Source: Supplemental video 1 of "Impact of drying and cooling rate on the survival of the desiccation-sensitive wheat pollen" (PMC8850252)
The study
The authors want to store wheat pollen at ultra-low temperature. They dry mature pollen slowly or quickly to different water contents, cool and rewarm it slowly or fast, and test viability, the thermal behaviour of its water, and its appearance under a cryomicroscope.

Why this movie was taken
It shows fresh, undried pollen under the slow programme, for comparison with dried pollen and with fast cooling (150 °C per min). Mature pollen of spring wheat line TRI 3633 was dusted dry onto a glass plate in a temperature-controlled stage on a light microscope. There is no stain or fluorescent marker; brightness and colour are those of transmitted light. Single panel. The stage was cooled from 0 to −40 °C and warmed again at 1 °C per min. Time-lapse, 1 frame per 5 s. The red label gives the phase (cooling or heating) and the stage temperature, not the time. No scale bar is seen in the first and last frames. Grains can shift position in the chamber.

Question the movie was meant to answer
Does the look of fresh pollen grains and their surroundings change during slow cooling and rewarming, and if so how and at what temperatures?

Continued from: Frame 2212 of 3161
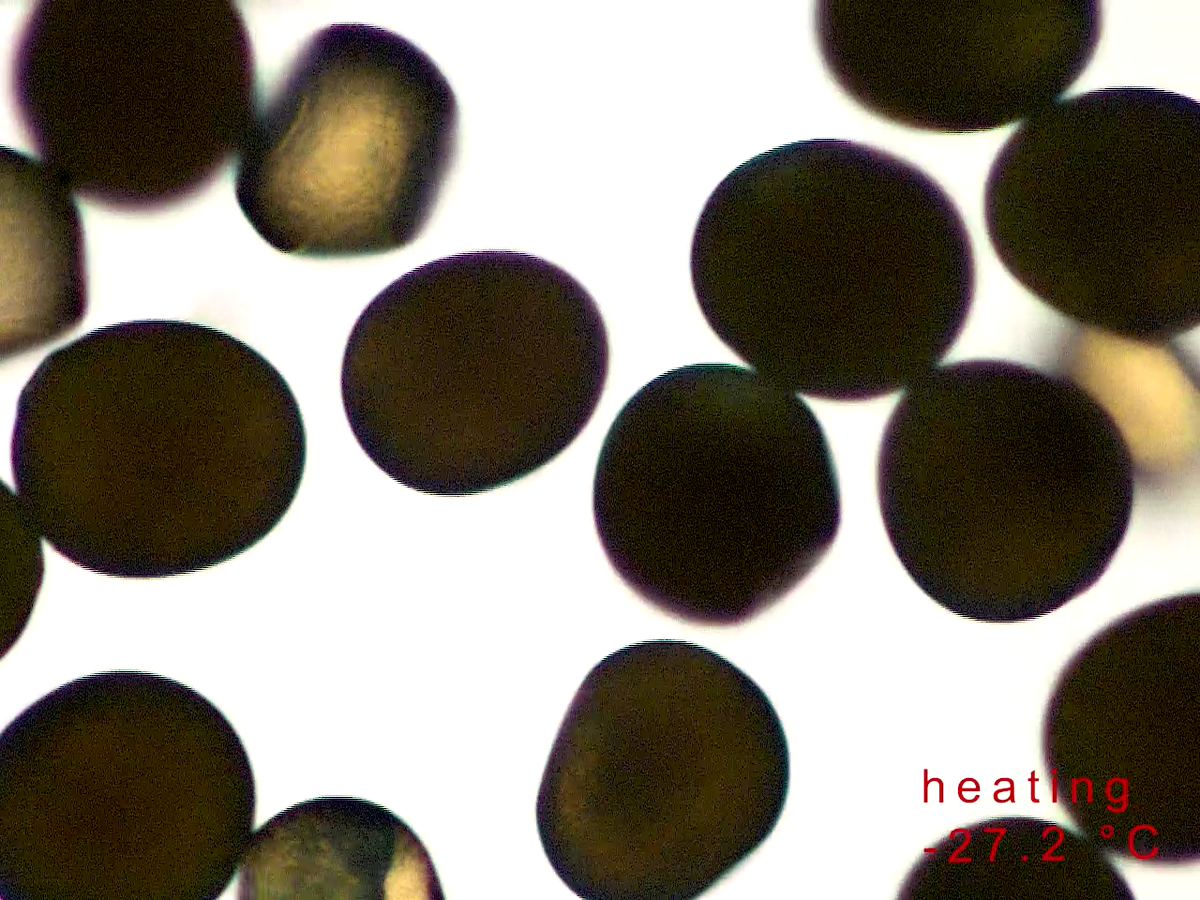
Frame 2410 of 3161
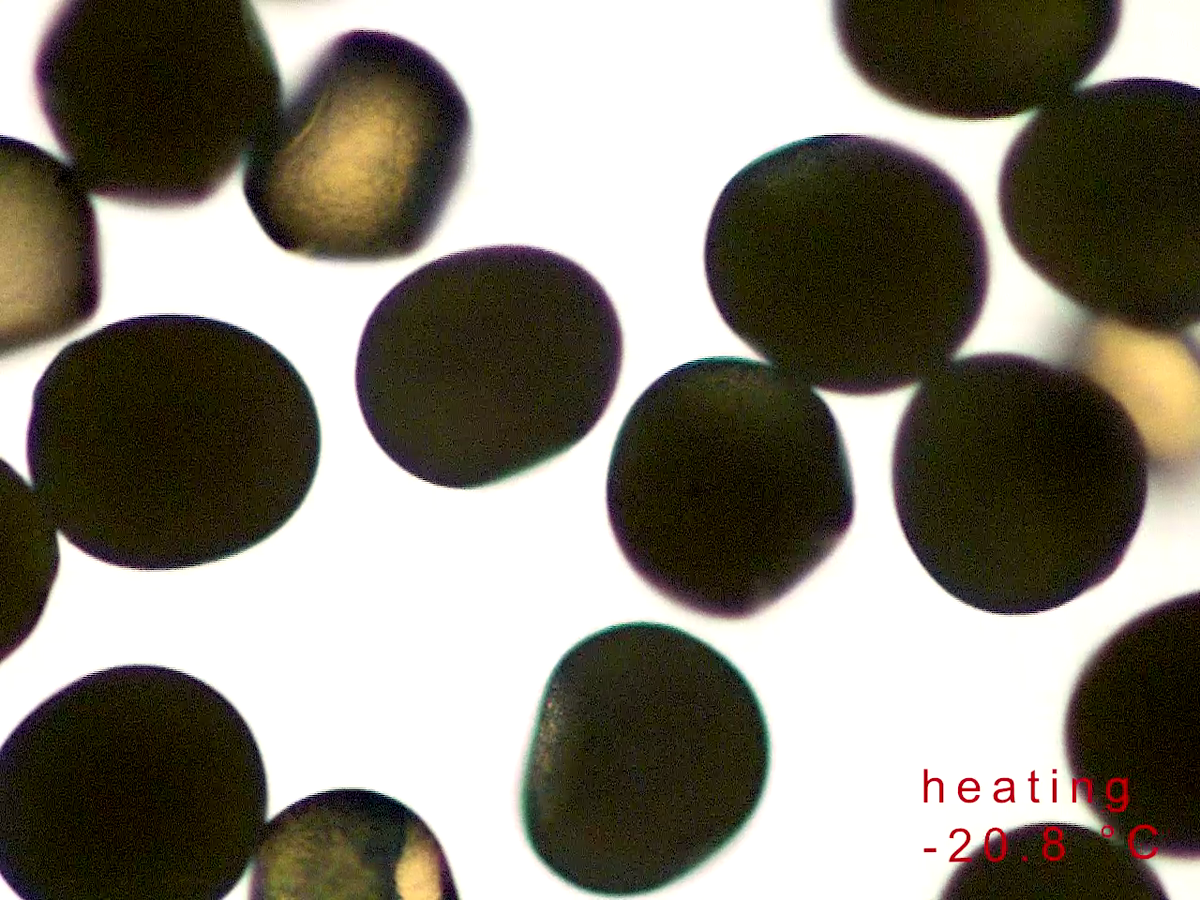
Ice inside the frozen grains reaches its greatest darkness and then begins, very slightly, to let light back through, while the grains seem to be losing water. The brownish light passing through the left oval, the lower-left grain and the lower-centre grain fades gradually, mostly by −24 °C, leaving interiors almost uniformly opaque. This fits recrystallization into more strongly scattering crystals. From about −26 °C in the isolated grain, and a few degrees later in most others, the interior lightens faintly again although the pale angular grain does not. Crystals growing beyond the size that scatters best would do this, and so might a little early melting or loss of ice.

Walls then begin to yield. The isolated grain flattens along its lower flank and the dark upper-left grain becomes angular, both clearest at −20.8 °C. With their surface frost gone and ice vapour pressure rising, water is probably subliming through the walls, so grains rounded out by freezing start to shrink without thawing. The left oval's shoulder also persists, making focus alone a less likely explanation.

The lower-centre grain shifts against its neighbours' drift and shows a speckled flank from about −23 °C, which may be wall sculpture or ice exposed as it rolls, or the start of local ice loss. No grain turns clear as full melting would make it.

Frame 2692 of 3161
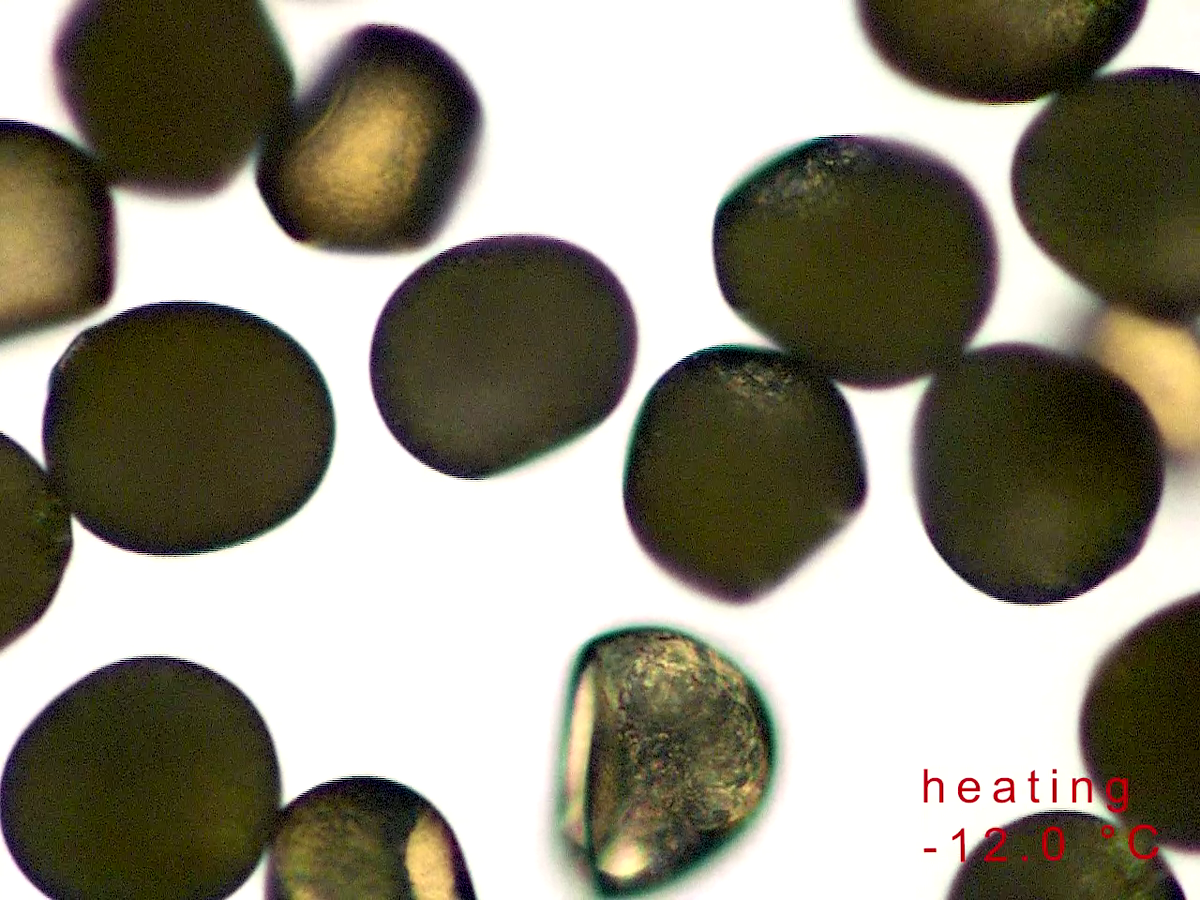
Ice inside the lower-centre grain is disappearing, and the grain is collapsing as it goes. Its speckled flank brightens by −17.9 °C and becomes a clear strip along a folded wall by −16.4 °C. From −14.9 °C the interior opens into translucent, mottled material, and by −12.0 °C the grain is a narrower half-moon. Such shrinkage exceeds what melting alone would cause, so water is probably leaving as vapour. Because ice-free pores left by drying would still scatter light, the clearing also suggests melting into concentrated sap. This grain dented early and probably held less water and more concentrated solutes, which would lower its melting point. The speckling on its flank was probably the start of this loss.

The trio's upper-left and lower grains develop similar speckled patches, with flatter walls and an outline 2–4% smaller, so they may be following. The other dark grains also roughly double the little light they transmit, smoothly and without visible structure, while the unfrozen angular grain does not brighten, so exposure does not explain it. Their ice is probably beginning to melt in concentrated sap, or coarsening into fewer, larger crystals, or being lost as vapour; most still hold a great deal.

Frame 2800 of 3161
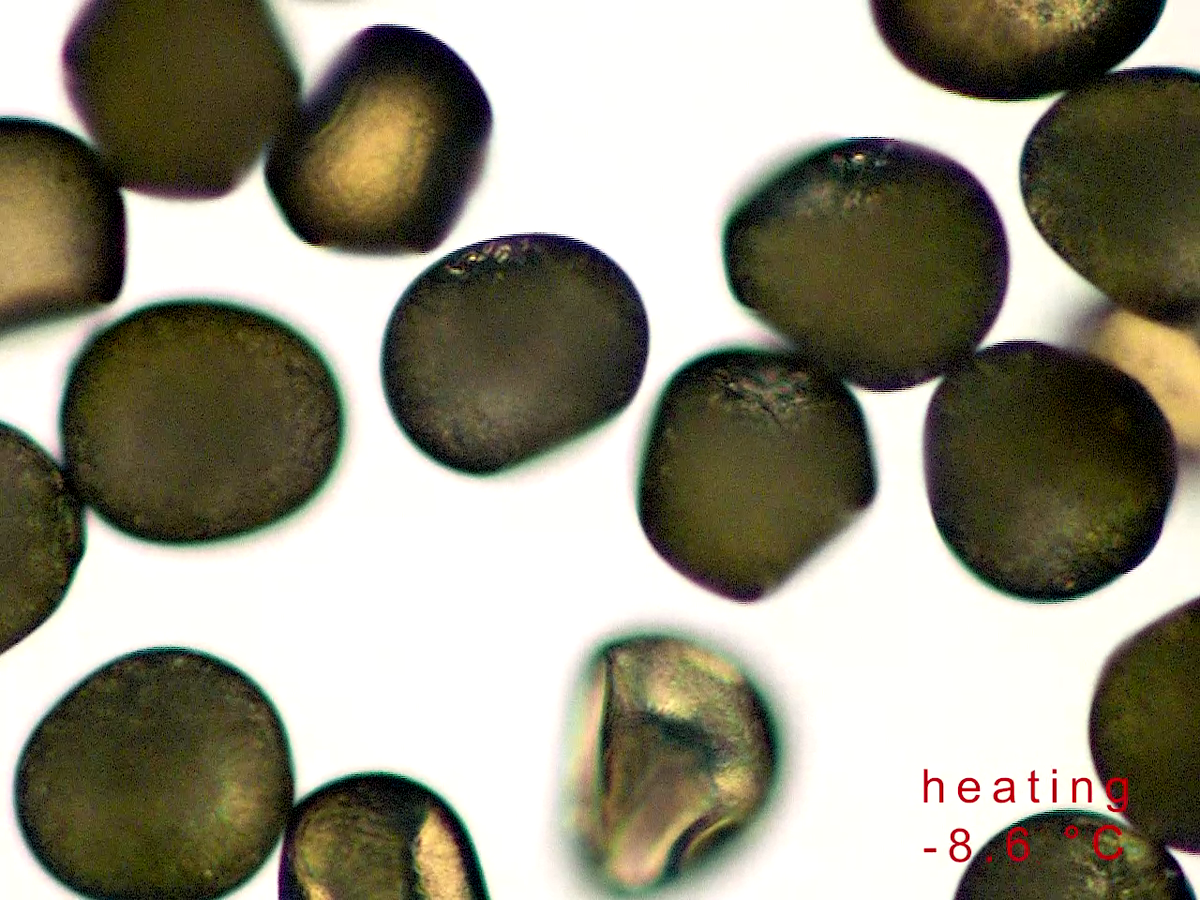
Ice is now retreating in many grains, and the lower-centre grain appears to have lost nearly all of its own. Its mottled contents smooth into clear, glassy folds by −11.2 °C, and a dark crease deepens across it by about −10 °C. The remaining concentrated cytoplasm probably no longer holds enough water to support the wall.

The isolated grain, uniformly dark at −12.0 °C, develops a speckled patch just inside its upper wall by −10.1 °C, which brightens to −8.6 °C. The trio's existing patches gain contrast without spreading far, while the left oval and lower-left grain lighten and turn granular toward their edges. The pale angular grain does not brighten, so exposure does not explain this.

This gradual onset fits ice melting over a range: as ice turns to water, the sap is diluted and the remaining ice melts at a higher temperature. Vapour loss at the wall may add to it, as the left oval shrinks slightly. Most interiors stay opaque, so considerable ice probably remains.

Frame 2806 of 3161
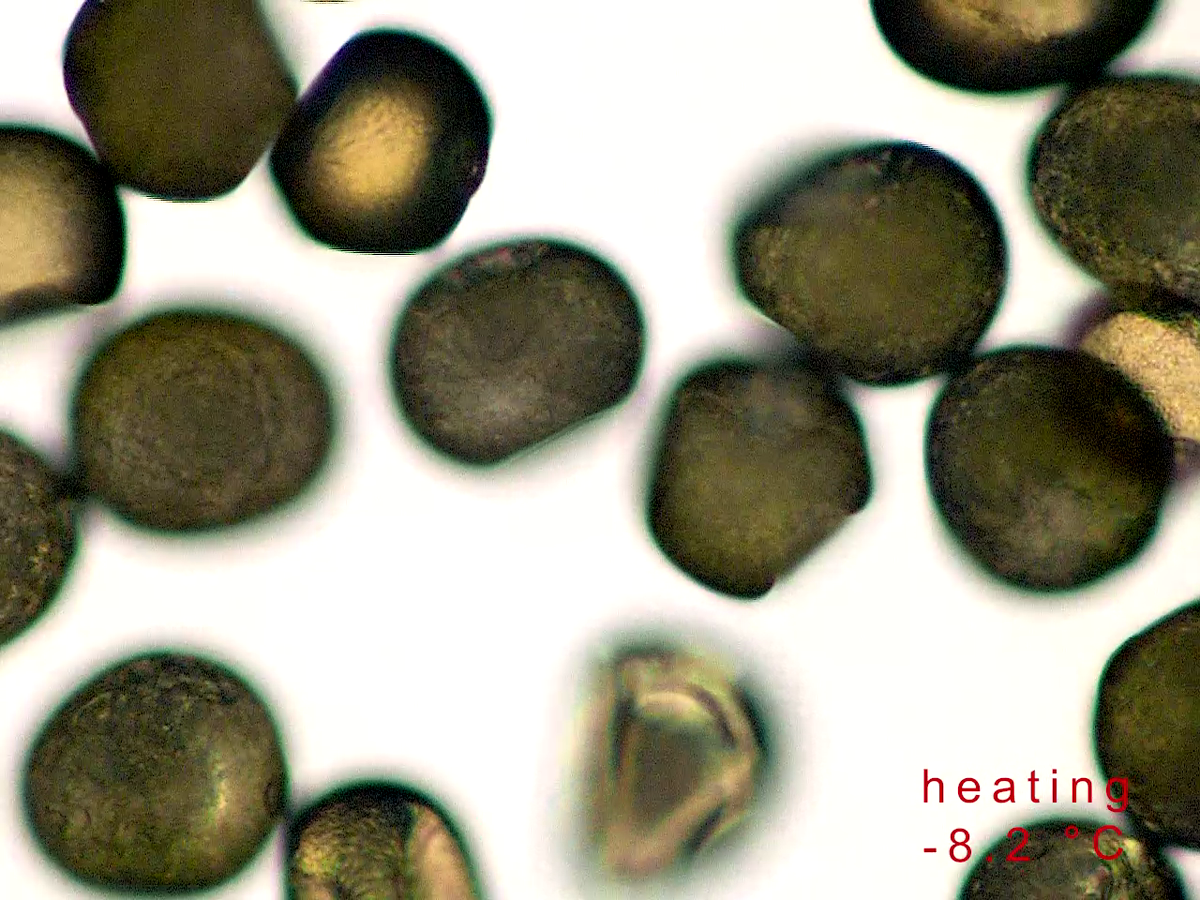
A refocus onto another level shows structure in grains that had looked uniformly dark, so their ice is probably no longer a fine, even mass. At −8.2 °C the left oval shows concentric rings around its centre, the isolated grain has lines converging on one point of its face, and the lower-left grain is patterned with small rounded outlines near its upper wall. They come into view during only 0.4 °C of warming, so they probably formed earlier and went unseen. Layers and lumps of coarsened, partly melted ice would look like this. Fine wrinkling of the wall, left with too little contents by vapour loss, is the alternative, and the two may be combined.

The lower-left grain's single pore also comes into focus at its edge, intact and without a tube.

The speckled patches of the trio and isolated grain fade as focus leaves them, so their ice has not necessarily melted. Most interiors remain opaque, and complete thawing is not evident.

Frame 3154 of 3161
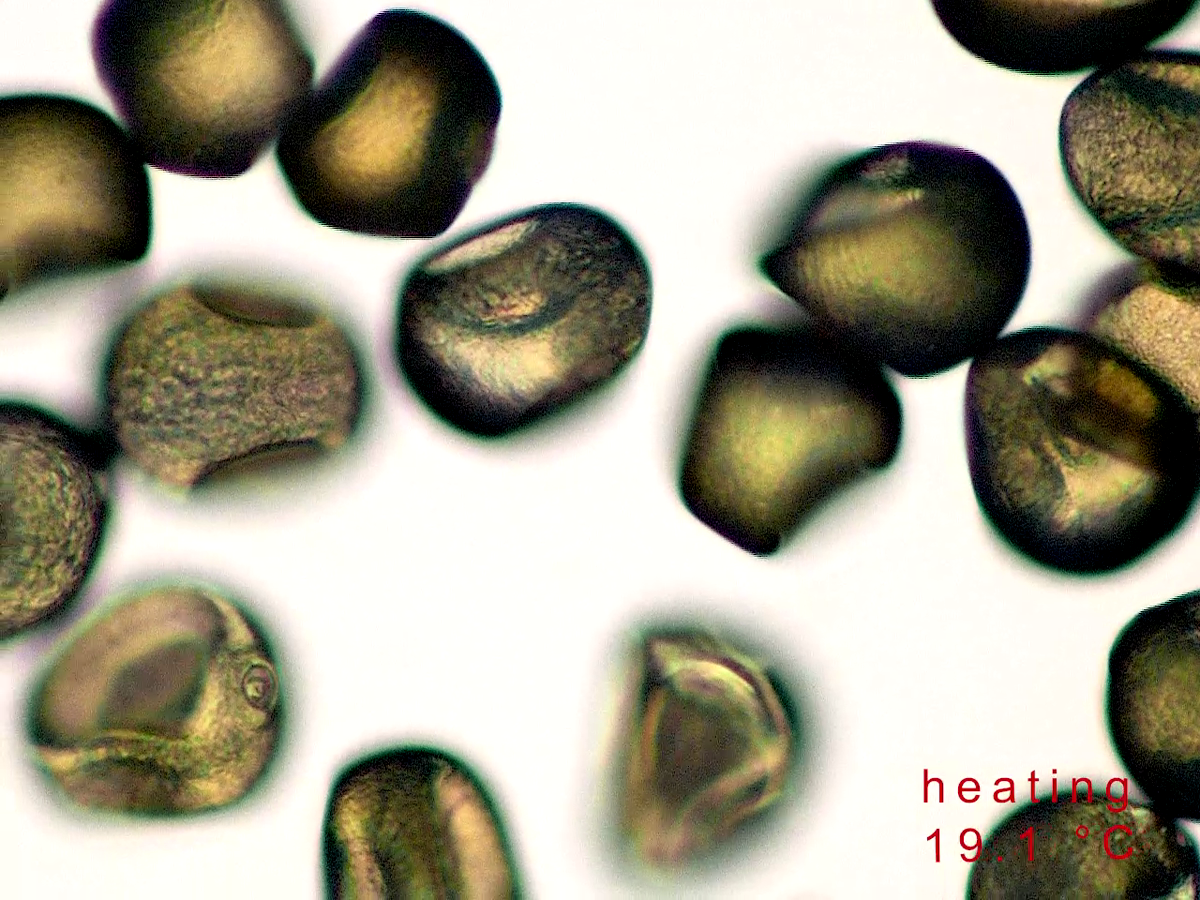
The ice left inside the grains has melted, and the thawed grains are caving in. The trio's upper-left and lower grains lose their dull speckling and become translucent between about −6.8 and −4.6 °C. In the left oval the rings break up from about −6.5 °C into rounded bodies up to about a fifth of the grain's width, which shrink and vanish by about −2.5 °C. The isolated grain shows plate-like outlines that are gone by about −3 °C. These are probably ice crystals that had coarsened until single ones could be seen, the last to melt. The end near −3 to −2 °C fits melting over a range in concentrated sap. The lower-centre grain, already clear, hardly changes.

As the ice melts, its support goes. The left oval gains opposing hollows by −2 °C, and the lower-left grain sinks and folds beside its pore. From 0 °C the reading climbs about seven times faster per frame, so this last stretch was either warmed faster or sampled more sparsely; during it the folds deepen and the lower trio grain's flank becomes concave by 19.1 °C. The cells have probably lost too much water to fill their walls, and dry air offers none back.

No grain bursts or visibly leaks, but internal freezing has probably damaged membranes; viability needs a separate test.

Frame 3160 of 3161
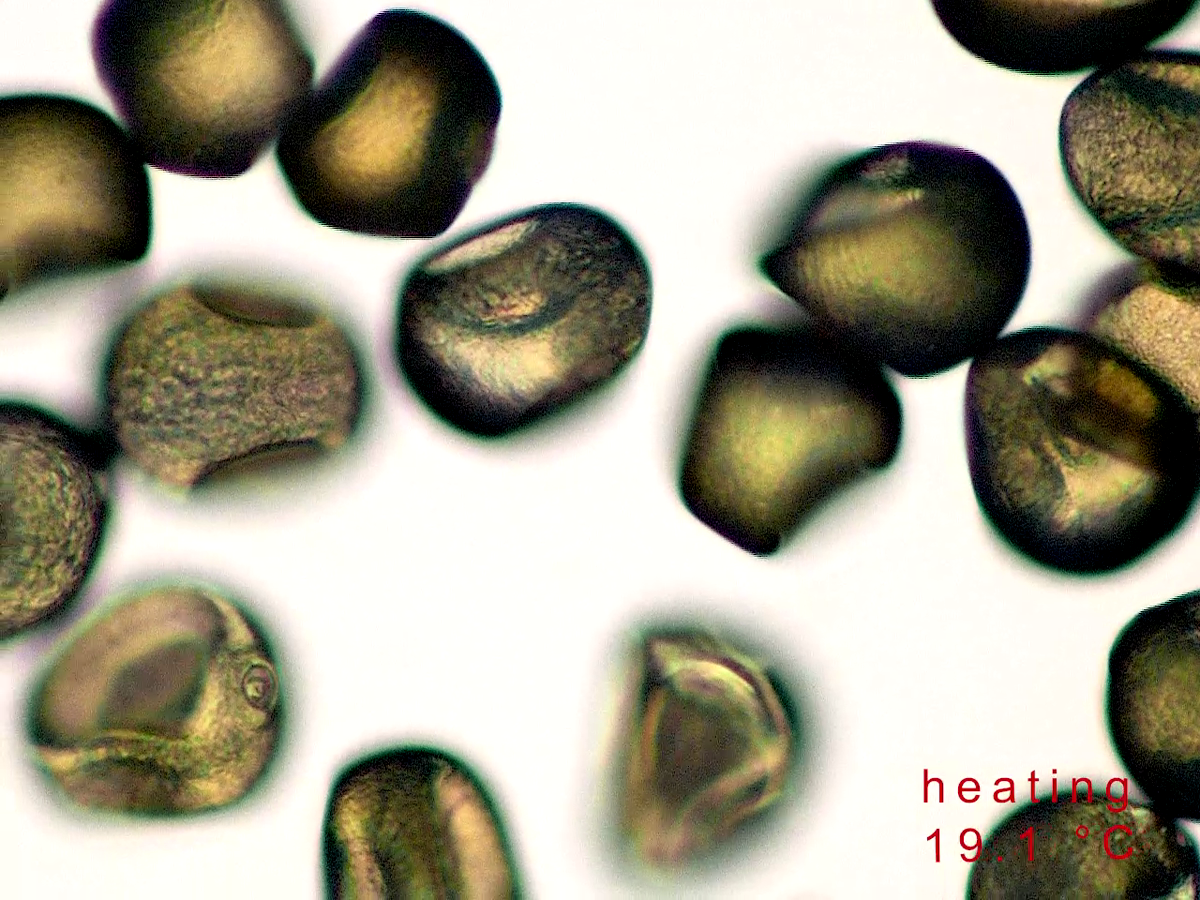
The thawed grains show no further change in the last moments of the run, near 19 °C. The left oval keeps its opposing hollows, the lower-left grain stays folded beside its pore, and the lower-centre grain remains a collapsed half-moon. Only seconds separate these views, so the stillness does not show that drying has stopped.

The grains end the run ice-free as far as can be seen, but dented and folded where most began plump. They show no sign of rounding out again, as expected in air that offers no water to restore turgor. No tube emerges from the visible pore, but without a stigma or medium none would be expected, so this says nothing about survival. Shape alone cannot separate harmless folding from drying and membrane damage from internal ice.

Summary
Mature wheat pollen is shed wet, and its fate in the cold depends on where that water freezes. Down to about −31 °C (frames 352–1372), most grains probably stayed supercooled in air; some slowly lost vapour and dented. Between −33.1 and −39.2 °C (by frame 1684), grains darkened one by one, each within ten seconds, probably from internal ice. Some dents flattened, some grains widened by about 2% in area, and small crystals grew on a few walls. A few, including the angular upper-left grain, never darkened.

During warming, the grains that had frozen last darkened further first (−38 to −32 °C, frames 1954–2062), and the others followed, to a maximum near −26 to −23 °C (frames 2116–2410), probably as ice coarsened. Surface crystals vanished by −27 °C (frame 2206), probably by sublimation. Grains then lightened slowly; the lower-centre grain cleared from about −18 °C and others mainly between −10 and −2 °C, consistent with melting in concentrated sap. By 19.1 °C (frame 3160), most were dented or folded. Cooling took about 40 min, the hold about 3 min and warming to 0 °C some 35–40 min; from 0 to 19 °C the reading rises about seven times faster per frame.

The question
Yes: the grains and their surroundings both change, and the movie answers this clearly for appearance. Cooling first brings gradual denting from about −4 °C (frames 706–1372), then abrupt darkening at −33 to −39 °C, mostly by −35 °C, with new surface crystals (frame 1684). During warming, these crystals disappear by −27 °C (frames 2068–2206), the grains clear mainly between −18 and −2 °C, and they end deformed (frames 2410–3160). Frost never fills the gaps between grains. The causes are only partly answered: a contrast step at about −31.7 °C and several focus shifts blur some details, internal ice is inferred from darkening, and nothing here measures viability.

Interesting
1. Some grains never darken: the angular upper-left grain, a left-edge neighbour and the already indented bottom grain. They may hold too little freezable water, suggesting natural variation in tolerance. Moderately sure: in the study's slow movie of flash-dried pollen, the crumpled grains also stay clear, although here the dented lower-centre grain did darken. Test: measure single-grain water content and ice by cryo-Raman, then test each grain's germination.

2. Touching grains freeze independently, the trio's members four and five minutes apart from the first, and those that freeze coldest are the first to darken again on warming. Walls and membranes may block ice spread, and colder nucleation may give finer ice that recrystallizes sooner. Sure of the independence, fairly sure of the order, less of the fine ice. Test: seed one grain with ice while imaging its neighbours, and follow crystals by Raman or X-ray diffraction during warming.

3. Surface crystals begin at discrete points as a grain darkens. Expansion may squeeze water through weak wall sites or the pore, marking where membranes fail. This is a guess; vapour condensation could also contribute. In the study's fast movie of fresh pollen, ice also beads the walls, but it melts into liquid bridges between grains that stay plump, so the collapse seen here probably needs the long, slow loss of vapour. Test: cryo-SEM of crystal sites, membrane-integrity dyes after thawing, and repeats at controlled humidity.

